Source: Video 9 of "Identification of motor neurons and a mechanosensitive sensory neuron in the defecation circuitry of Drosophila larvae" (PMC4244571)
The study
The authors examine how larvae defecate, which neurons take part, and whether known mechanotransduction channels, including the TRP channel NOMPC, matter for a single sensory neuron at the anus (anus sensory neuron, ASN). Its cell body lies on the anterior side of the anal slit and its dendrites surround the slit.

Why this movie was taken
It is the rescue condition in a set comparing wild-type and channel-mutant larvae. The larva lacks its own NOMPC (nompC1/nompC3), and NOMPC-Gal4 drives wild-type NOMPC, the calcium sensor GCaMP5 (green, brighter when calcium rises) and mCherry (a red reference; only green is visible in the frames supplied). The intact third-instar larva is lightly pressed under a cover glass and imaged by confocal microscopy with a 20x objective; the anus opens spontaneously and tissue may shift. Single panel, 128 by 128 pixels, no labels, clock or scale bar; frame interval not stated. About half of the 800 frames are duplicates.

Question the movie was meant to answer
What, if anything, happens to calcium in the ASN of this larva when the anus opens, and where in the cell?

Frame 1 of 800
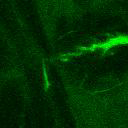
The anus is probably closed here, and this frame gives the baseline against which the ASN's calcium must be judged. The larval anus is a muscular slit at the end of the hindgut: hindgut contraction and opening of the slit expel waste, while the ASN, whose dendrites surround the slit, is well placed to sense its wall being stretched. NOMPC is a mechanically gated cation channel in other fly touch neurons; here, wild-type NOMPC has been returned to NOMPC-Gal4 cells in a larva lacking its own. If that restores sensing, opening should deform the dendrites, admit cations and depolarise the cell, and GCaMP5 should brighten as calcium enters through NOMPC, voltage-gated channels or both.

No gaping lumen is evident. The intense, ragged band tapering inward probably follows the closed slit, but one frame cannot separate dendrites crowded along it from autofluorescent cuticle or gut contents. A separate slender, spindle-like element beyond its tapered end may be the ASN's cell body or a neurite, and faint arcs flanking the band could be dendrites or tissue folds. Brightness alone does not show activity, since GCaMP5 level, thickness and focus also set it. With no usable mCherry signal, tissue movement will be the main rival explanation for any later brightening.

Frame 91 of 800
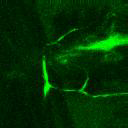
The ASN has probably just fired: GCaMP5 stays near baseline to about frame 87, then jumps by frame 91 in both the cell body and its branches. The spindle beside the slit's anterior end now reads as the ASN: its broad base is probably the cell body proper, and its tapering limb, pointing toward the opposite flank, may be a main dendrite. A process from the base points toward a forked dendrite along one flank; another dendrite lights up on the opposite flank. The earlier arcs are therefore dendrites, not folds.

The wall moves first. At frame 87 the slit's band is already thicker and the fork's posterior stretch further out, while calcium has barely changed. In other larvae of this study, the open anus appears as a broadened, glowing band rather than a dark gap, so this is probably opening, and the band is more likely gut contents or cuticle than dendrite.

A brief swelling around frames 21–25 spread the flanks nearly as far without a clear calcium rise. Visible spreading is therefore not always enough; speed, strain out of view or recent activity may matter. Refocusing probably sharpens the dendrites, but that silent swelling and the steady background favour a real calcium rise. Whether dendrites or cell body led, and how calcium enters, is unresolved.

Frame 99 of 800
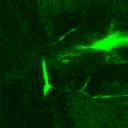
The ASN's calcium signal is now receding from its dendrites while the cell body stays bright. The forked dendrite holds its signal briefly, then its link to the cell body nearly disappears and the fork fades; the opposite dendrite also dims, most near its anterior end. The cell body shrinks only slightly in apparent extent, though near-saturated signal could hide an early decline there.

Thin dendrites have much membrane for their volume, so pumps and exchangers can probably clear calcium from them sooner than from the cell body. Reduced entry, through channel adaptation or the end of depolarisation, could contribute. The wall has not recoiled: the slit's band is widest near frame 93 and still almost as broad at frame 99, and the fork's posterior stretch stays displaced outward, so the loss begins while stretch probably persists. Yet the fading is uneven, with the posterior stretch beyond the fork persisting, so parts of the dendrite may instead be leaving focus.

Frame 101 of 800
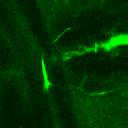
The anal wall is probably starting to recoil, in one abrupt step between successive distinct images, while the ASN's calcium signal keeps falling in its dendrites. The slit's thick band gives way anteriorly to a thin, kinked, ragged strand resembling the baseline, as if the lips are coming back together and refolding. The forked dendrite moves slightly toward the slit's midline, but the opposite dendrite slides mainly anteriorly, and oblique folds appear near the cell body. A body-wall contraction or tissue shift may therefore account for part of the movement.

The fork is now barely visible and the posterior stretch shortens, whereas the cell body stays intense but looks somewhat smaller. Relaxing stretch would reduce channel opening and let calcium clearance win, yet the dendrites were fading before this movement, so recoil cannot have started their decline. Some of the new dimming, and the cell body's shrinkage, could be loss of focus.

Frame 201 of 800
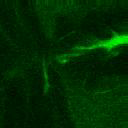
The ASN is returning toward rest: calcium now falls in the cell body too, after its earlier drop in the dendrites. The cell body dims most steeply at first, losing half its rise by about frame 107 to 110 and nearly all by about frame 151, then stays faint without a second rise. That front-loaded decline fits calcium extrusion and uptake outpacing reduced entry, although GCaMP5's own unbinding also shapes the curve.

The slit's anterior strand shifts early into staggered, thin folds and then holds, and its band stays narrow, so the wall has probably settled closed and no longer stretches the dendrites. Only weak traces of the dendrites remain on both flanks.

Defocus is now a poor explanation for most of the fading, because the cell body keeps its slender outline in place and stays dim even when nearby slit folds look crisp. The slit's posterior band remains intense throughout, further favouring cuticle or gut contents over ASN dendrite.

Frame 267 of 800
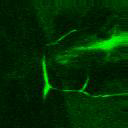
The ASN has probably fired a second time, and here the wall clearly moves first. Its calcium stays low through frame 263, with only faint flicker in the cell body, begins to rise at frame 265 and is high by frame 267 in the cell body, the forked dendrite and the opposite dendrite. So steep a jump suggests that a threshold was crossed. It also shows that the neuron recovered after the first response, so the earlier decline was not bleaching or damage.

At frame 263 the slit's band is already broader and the forked dendrite's posterior stretch further from the slit, while the ASN is still at baseline. Wall spreading therefore precedes the calcium rise by about one distinct image, as expected if stretch triggers it, although a shared motor cause is not excluded and GCaMP5 itself lags calcium. A smaller swelling of the band at about frames 237–243 produced no response, so modest spreading is not enough.

Some dendritic sharpening may be refocusing, but the cell body brightens severalfold in place while the background does not, favouring calcium. The entry route and the leading compartment remain open.

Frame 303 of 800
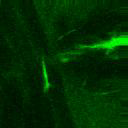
The ASN is recovering from its second response in the same order as the first: calcium falls in the dendrites before the cell body. The fork's link to the cell body fades first. The fork and opposite dendrite stay bright to about frame 275, with no sign of a further wave, then fade steeply to short, faint pieces. The cell body holds its signal to about frame 281, then falls, losing roughly half its rise by frame 303.

The slit's band broadens again and is widest around frames 277–291, just when the dendrites and then the cell body are fading. Only later does it thin into a ragged strand, as the fork's posterior stretch moves back toward the slit after about frame 299. Calcium therefore falls well before the wall recoils, which suggests a response mainly to stretch onset, limited by channel adaptation or a brief spike burst, with rapid clearance in thin branches. Stretch-sensitive chordotonal neurons of fly larvae likewise respond transiently, to the velocity of stretch (PMC11418168).

Repeated wall movement could also repeat a focus shift, so the last dendritic dimming is less secure.

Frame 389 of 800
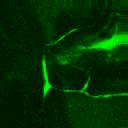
The ASN has probably fired a third time, after fully settling from the second response. Calcium in the cell body keeps falling until about frame 346, then stays low with only minor flicker through frame 383. It begins to rise at frame 385, and by frame 389 the cell body, forked dendrite and opposite dendrite are all bright, while the background is not.

The wall again leads. At frame 385 the slit's band has made most of its early broadening and the fork's posterior stretch already lies further out, when calcium has barely risen; the anterior folds also blur. This third pairing makes chance coincidence unlikely. Whatever ends each response, such as channel adaptation, evidently resets during the quiet period. Saturation hides the cell body's amplitude, but the fork becomes about as bright as in the earlier responses.

A faint twig now runs from the fork toward the slit's anterior end, and thin processes appear on the opposite flank, probably finer dendrites made visible by calcium or focus. The fork's link is bright near the fork but faint beside the cell body, so spread between them cannot be traced. NOMPC's contribution needs the unrescued mutant for comparison.

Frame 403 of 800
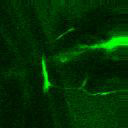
The ASN is entering its third recovery, with calcium again falling in the dendrites before the cell body. The fork's link to the cell body and the faint twig weaken first, while the slit's band is still broadening. The fork's short branch holds longer and then fades steeply, and the opposite dendrite dims and loses its anterior end. The cell body stays bright, although its broad base has shrunk.

The wall seems to relax gradually this time: the band narrows stepwise, and the fork and its posterior stretch then shift toward the slit. Much of the fork's fading overlaps this narrowing, so the claim that dendritic calcium falls before recoil holds here only for the thinnest parts. Reduced stretch probably adds to adaptation and rapid clearance.

One bright piece of the posterior stretch persists while its neighbours dim, and the slit folds sharpen late, so a focus change probably exaggerates some of the loss.

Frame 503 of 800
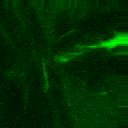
The ASN completes its third recovery and then rests, its calcium settling in the cell body after it has already gone from most of the dendrites. The fork and its link to the cell body are almost lost by frame 420, while the cell body is still clearly bright. The cell body then loses most of its signal by about frame 436 and stays near a low plateau, with only small flicker and no fourth rise. That early, steep fall again fits extrusion and uptake outpacing entry. Its faint outline is probably GCaMP5 at resting calcium.

The slit looks closed throughout. Its anterior folds shift slightly and brighten a little as the cell body dims, so a general loss of light or focus cannot explain the neuron's decline. These small fold changes evoke no visible response, which suggests, without proving, that the ASN needs larger wall deformation. A short piece of posterior dendrite and a trace of the opposite one remain.

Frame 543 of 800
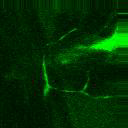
The ASN has probably fired a fourth time. Calcium in the cell body stays low through about frame 537, then climbs to frame 543 together with the forked and opposite dendrites. The climb is slower than before: four frames after it starts, the cell body is still clearly dimmer than at the same stage of the first response. Several distinct images catch the rise, yet cell body and branches gain signal together, so neither visibly leads.

The wall deforms at least as early. At frame 539 the band is slightly broader and the fork's posterior stretch further out, when calcium has hardly changed; by frame 543 the slit's posterior band swells and flares and its anterior folds blur, while the cell body stays almost in place. That is local spreading rather than a shift of the whole tissue, and probably opening.

A thin, nearly continuous process now joins the cell body's base to the fork, supporting the fork's identity as an ASN dendrite. Refocusing may sharpen it, but the cell body's brightening against a steady background favours calcium. The responses recur at uneven intervals, consistent with spontaneous anal movements driving them.

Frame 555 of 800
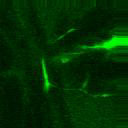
The ASN peaks and enters its fourth recovery, with calcium again leaving the fork while the cell body stays bright. Cell body and fork keep brightening to about frames 547 to 549, and the posterior stretch and opposite dendrite to about frame 551. This peak is weaker than the earlier ones in every part, and the cell body is not saturated, so its later decline is not an artefact of clipping. The fork's short branch and its link to the cell body then fade quickly; the opposite dendrite and one spot on the posterior stretch outlast them.

The slit's band narrows from the start, while calcium is still rising. Yet the fork's posterior stretch moves further outward until about frame 549 and returns only as the fork fades, so the wall that carries the dendrite probably relaxes later than the slit's band suggests. Falling stretch may therefore help end this response, alongside adaptation and rapid clearance.

The cell body's base shifts slightly toward the slit too, so some of the movement is tissue shift. The slit folds sharpen late, so a focus change may exaggerate the fork's fading.

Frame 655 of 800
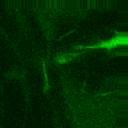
The ASN completes its fourth recovery and returns to rest. Calcium in the cell body has already dropped most of the way by frame 572, falls slightly further by frame 588, then holds a low plateau with only small flicker and no fifth rise. The fork and its link to the cell body are essentially lost by frame 572, while faint lengths of the posterior stretch and opposite dendrite persist. As before, this early, steep fall probably reflects extrusion and uptake once entry has declined, with GCaMP5's own kinetics shaping the curve.

The slit's band narrows by frame 572 and its anterior folds become clearer, then both stay nearly fixed, so the wall has probably settled closed. The neuron thus stays quiet while the wall is still, as expected if anal movement drives its responses. The cell body dims in place while nearby folds stay visible, so defocus cannot explain most of the fall. Return to a similar baseline after four responses argues against progressive calcium overload.

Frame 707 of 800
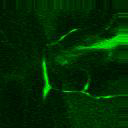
The ASN has probably fired a fifth time, again from a quiet baseline. Calcium in the cell body stays low through frame 703, with only flicker, shows a small first rise at frame 705 and is high by frame 707, together with the fork, its posterior stretch and the opposite dendrite. At frame 705 cell body and fork have each gained about the same small share, so no leading compartment is resolved. The sensor's response is still strong after four cycles, so the transduction machinery evidently recovers during each rest.

The slit's band has made most of its broadening by frame 705, and the fork's posterior stretch already lies further out, so the wall again runs ahead of calcium. The opposite dendrite hardly moves. The wall therefore probably spreads unequally, yet both flanks brighten; local channel entry on each side or spikes spreading through the whole cell could explain this.

The folds beside the slit's anterior end dim as the neuron brightens, which rules out a general gain in light. Refocusing may still sharpen the dendrites, including the opposite one, now traceable closer to the cell body, and the fork's incomplete link.

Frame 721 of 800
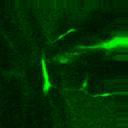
The ASN is entering its fifth recovery, with calcium leaving the fork while the cell body stays bright. The response first peaks: the cell body and all dendrites are brightest around frames 711 to 717, just after the slit's band is widest near frame 709. The fork's thin link is already weakening by then, as expected if fine processes clear calcium soonest.

The slit's band has narrowed by frame 716 while the fork's short branch is still bright. The posterior stretch, however, stays displaced outward until about frame 717 and then returns as the branch fades steeply by frame 721, so the wall beside the dendrite relaxes with the signal rather than clearly before it. Falling stretch, and so less channel opening, probably helps end the signal alongside adaptation and extrusion.

The posterior stretch shortens but stays fairly bright, and the opposite dendrite loses its anterior end. The cell body's base shrinks and shifts similarly, so tissue movement or focus probably contributes to this uneven loss.

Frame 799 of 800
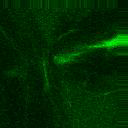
The ASN completes its fifth recovery and ends the movie at rest. The fork and its link to the cell body are almost gone by frame 734, while the cell body is narrower but still bright. The cell body then loses most of its signal by frame 747, dims a little more by frame 760, and stays low with no sixth rise. This again fits calcium leaving fine dendrites first, with extrusion and uptake then clearing the cell body.

The slit's anterior folds brighten and spread toward the cell body as it dims, then nearly hold, so the wall has probably settled closed and general light loss cannot explain the neuron's decline.

Overall, calcium rose five times in cell body and dendrites, each time at or just after the start of wall spreading and each time reversibly. That fits restored mechanosensing. In the unrescued mutant larva of this study, the slit opens wide while the cell body's GCaMP5 stays flat, so the contrast supports a need for NOMPC. It does not show whether NOMPC is the stretch-gated channel itself, and the leading compartment is unresolved here.

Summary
The ASN lies at the anterior end of the anal slit, with dendrites along both flanks, well placed to sense stretch of the wall. In this rescued larva it responded five times from low calcium, beginning at about frames 89, 265, 385, 541 and 705. Each time the slit's band broadened and one flank's dendrite moved outward at or about one distinct image before GCaMP5 rose in the cell body, forked dendrite and opposite dendrite. Two other swellings, at about frames 21–25 and 237–243, drew no clear response. Calcium left the fine dendrites first. The cell body stayed bright (frames 403, 555), then fell to near rest by about frames 151, 346, 436, 572 and 747. In the first two recoveries dendritic calcium fell while the wall was still spread; in later ones the fall overlapped relaxation. Reduced stretch, channel adaptation and calcium extrusion probably all contribute. The fourth response was the weakest. Frame 1's brighter cell body may reflect an earlier response, focus or later bleaching.

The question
Largely. When the slit spreads, calcium rises strongly and reversibly in the ASN's cell body and dendrites; compare frames 91, 267, 389, 543 and 707 with rest at 201 and 799. No dark lumen appears, but in other larvae of this study the open anus also shows as a broadened, glowing area, so spreading is probably opening. In the unrescued mutant larva the slit's area doubles while the cell body's signal stays flat, which supports a need for NOMPC, though one larva of each kind does not prove it or show that NOMPC is the channel itself. Cell body and dendrites rise together at this time resolution. Saturation hides the cell body's amplitude except in the fourth response, and mCherry correction is unavailable. Streaked margins suggest that the images were aligned computationally, so the cell body's steady position is weak evidence against tissue movement. Its severalfold brightening against a steady background, and the swellings without brightening, favour calcium over focus. The spindle may be the cell body plus a main dendrite.

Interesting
1. Dendritic signal fades before the cell body's, even in the unsaturated fourth response, and the posterior stretch outlasts the fork. Thin branches may clear calcium faster, or different parts may experience different strain. The order is fairly secure; the regional difference is not, because of focus. Fast volumetric imaging with a calcium-insensitive reference would test both.

2. The early swelling at frames 21–25 spread the flanks nearly as far as a response-evoking one, yet the ASN stayed quiet; the second response faded while the slit was at its widest. The ASN may report the speed or onset of stretch, as larval chordotonal neurons do (PMC11418168), or may still have been adapted. I am unsure. Stretching the slit at controlled speed, size and interval would separate these.

3. Responses recur roughly every 120–180 frames. A hindgut or central motor rhythm may drive the wall, with the ASN reporting each cycle; cover-glass pressure could instead provoke it. Recurrence is clear, true rhythmicity is not after five events. Longer recordings of gut contraction and ASN calcium, with the ASN silenced or pressure varied, would test this.

